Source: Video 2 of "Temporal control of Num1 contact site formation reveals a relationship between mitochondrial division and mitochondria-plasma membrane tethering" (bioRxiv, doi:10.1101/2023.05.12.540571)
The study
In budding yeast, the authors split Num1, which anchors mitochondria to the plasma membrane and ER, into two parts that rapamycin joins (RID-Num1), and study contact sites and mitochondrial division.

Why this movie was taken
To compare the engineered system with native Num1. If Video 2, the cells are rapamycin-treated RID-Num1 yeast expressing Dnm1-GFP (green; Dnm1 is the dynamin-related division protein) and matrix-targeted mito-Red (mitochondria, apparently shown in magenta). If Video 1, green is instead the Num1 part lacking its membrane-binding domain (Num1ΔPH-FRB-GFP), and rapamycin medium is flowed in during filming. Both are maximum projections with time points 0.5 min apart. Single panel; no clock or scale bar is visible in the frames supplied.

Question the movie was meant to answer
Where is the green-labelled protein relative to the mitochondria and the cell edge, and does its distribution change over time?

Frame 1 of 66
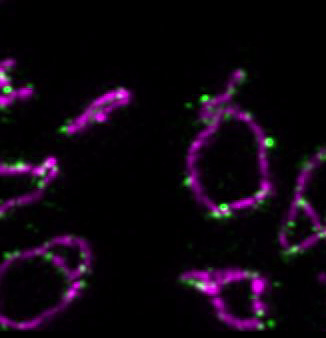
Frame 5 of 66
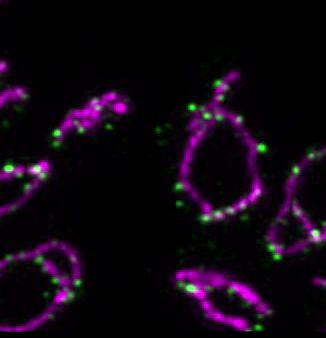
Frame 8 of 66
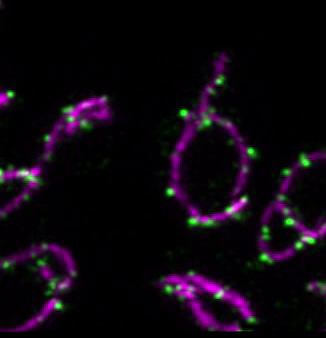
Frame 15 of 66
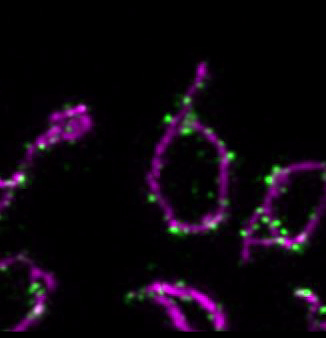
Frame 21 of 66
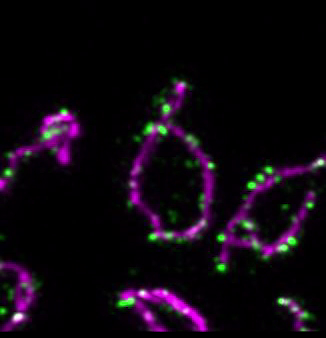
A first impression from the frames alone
Long-lived GFP sites on the outer side of the loop that dim and refill without moving. Frames: three sites on the loop carry a punctum at every time point, mostly on the outer side of the tubule on opposite flanks, so a channel offset is unlikely. The left one dims (about frames 19-25 and 43-52) and brightens again at the same place (frames 31 and 55), while neighbouring puncta come and go. Inference: the site outlasts its Dnm1 content, so something else, perhaps a Num1 cluster, cortical ER or Mdv1/Caf4 scaffold, may mark it and let Dnm1 reload. This would make two classes of Dnm1 site on one tubule: cortical and long-lived, versus mobile and short-lived.

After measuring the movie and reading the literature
Fission protein stays parked at cell-edge mitochondrial spots
In one yeast cell, two clusters of a mitochondria-cutting protein, and less continuously a third, stay at fixed outward-facing spots for about ten minutes while most other clusters come and go; the authors already report such stable edge clusters, and the claimed emptying and refilling is brightness variation in clusters that are not seen to empty.

No Num1 or membrane marker, photobleaching or unrapamycined control is available, so what holds these foci, and whether they refill, cannot be tested here. The evidence is one loop in one cell plus one neighbour.

Budding yeast anchors mitochondria to the cell edge with Num1. The first reader saw three Dnm1 spots on a mitochondrial loop that stayed put, one dimming and brightening in place. The movie has 20 time points and is the Fig. S5 cell, captioned Video 2; the listed strain has untagged Num1, so green is Dnm1.

After aligning on mitochondria alone, peaks lie within 5 px at the left and right sites in 20 of 20 points and the lower in 19. Random rotations reach at most 16-17. All three lie outward at every detection (means +5 to +8 px; other non-neck puncta +0.9), which a channel shift cannot produce on opposite flanks.

Several measurements narrow this. Only 2 of 102 linked tracks, left and right, run throughout; the lower site breaks into tracks of 6 and 13. With a 3 px radius, counts fall to 13, 18 and 11. A further site at 62 degrees recurs in 16 of 20 but is only +1.7 px out, so persistent and cortical are not one clean class, although 4 of 5 non-neck tracks lasting eight or more points are at least 3 px outward, against 13 of 54 single-point tracks. In the neighbour, one site recurs in 11 of 12 points, outward in all 11.

Refilling is weaker. The left spot falls to about 0.3 of its usual share at points 7-8 and recovers at point 9. It remains a peak of 79-104 over background 1-2, so it is not seen to empty. The right site falls partly at the same points, suggesting a shared imaging effect; undiminished local red argues against plain defocus. The second dip is 0.6 by loop green but 0.7-0.9 by field green, hence unresolved. Saturation limits all intensities.

The simplest reading is known. The paper states a stable cortical Dnm1 population, arrows the left, right and top-left foci in Fig. S5, and discusses a Num1-held reservoir. Fig. 2C reports about three to four RID-Num1 clusters per cell, compatible but not proof. A later review attributes Dnm1-Num1 colocalisation to Caf4; Caf4, not Mdv1, orients Dnm1 to the cortex (citing earlier work). All six main figures were viewed and none follows Dnm1 foci over time. What remains is a measurement of a stated result and one ambiguous, uncommented dip.

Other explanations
1) Different puncta replacing one another at the same place: about 10% for left/right, about 35% for lower (broken track). Needs faster imaging; 30 s sampling cannot exclude it. 2) Channel misregistration: under 2%; a shift cannot move opposite flanks outward. 3) First dip wholly from projection, thin-stack clipping or intensity fluctuation: about 45%; right falls at the same points, Spearman left/right 0.52, p=0.018, but local red does not fall and lower and top-left do not fall at point 8. 4) Second dip as artefact: about 60%; depends on the normaliser. 5) Unloading and reloading on a scaffold that outlives Dnm1: about 15%; the left peak never vanishes and no scaffold is labelled. 6) GFP-stabilised oligomers, reported for mammalian Drp1 (abstract only): about 10% as contributor; does not explain cortical side. Rivals 3 and 5 need z-stacks, photobleaching and a Num1 label, none available.

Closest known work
Nearest is the source preprint 10.1101/2023.05.12.540571 (opened): same cell, same left and right foci, called stable and cortical. Left as new: only numbers (occupancy, offset, intensity trace) for one loop, and an uncommented brightness dip. PMC12033498 (opened), review: a subset of Dnm1 foci colocalise with cortical Num1, Caf4-dependent, citing Cerveny 2007, Lackner 2013, Casler 2024; single-focus intensity not described in the passages read. PMC3534038 (opened): cites Schauss 2006 that Caf4, not Mdv1, orients some Dnm1 puncta to the cortex; no dimming in passages read. PMC4755738 (opened): mammalian Drp1 has stationary non-productive and motile puncta in equilibrium; not tether-linked. PMC3654481 (opened): Dnm1 beside ERMES at division sites; a different site class. PMC11883241 (opened): no match for Dnm1 or Caf4. PMC7479153: abstract only. The originals Lackner 2013, Cerveny 2007 and Schauss 2006 were not opened.

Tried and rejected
Rejected: channel offset (outward on opposite flanks); stage drift (red-only registration); duplicate frames as data (20 points); chance coincidence for left and right (nulls reach 16-17 of 20); tagged Num1 in green. Came out against my first reading: lower site is not one continuous track; a recurrent 62 deg site is not clearly outward; the second dip does not vanish under loop normalisation; tight radius lowers counts. Not testable: z position, Num1 identity, perturbation, turnover.

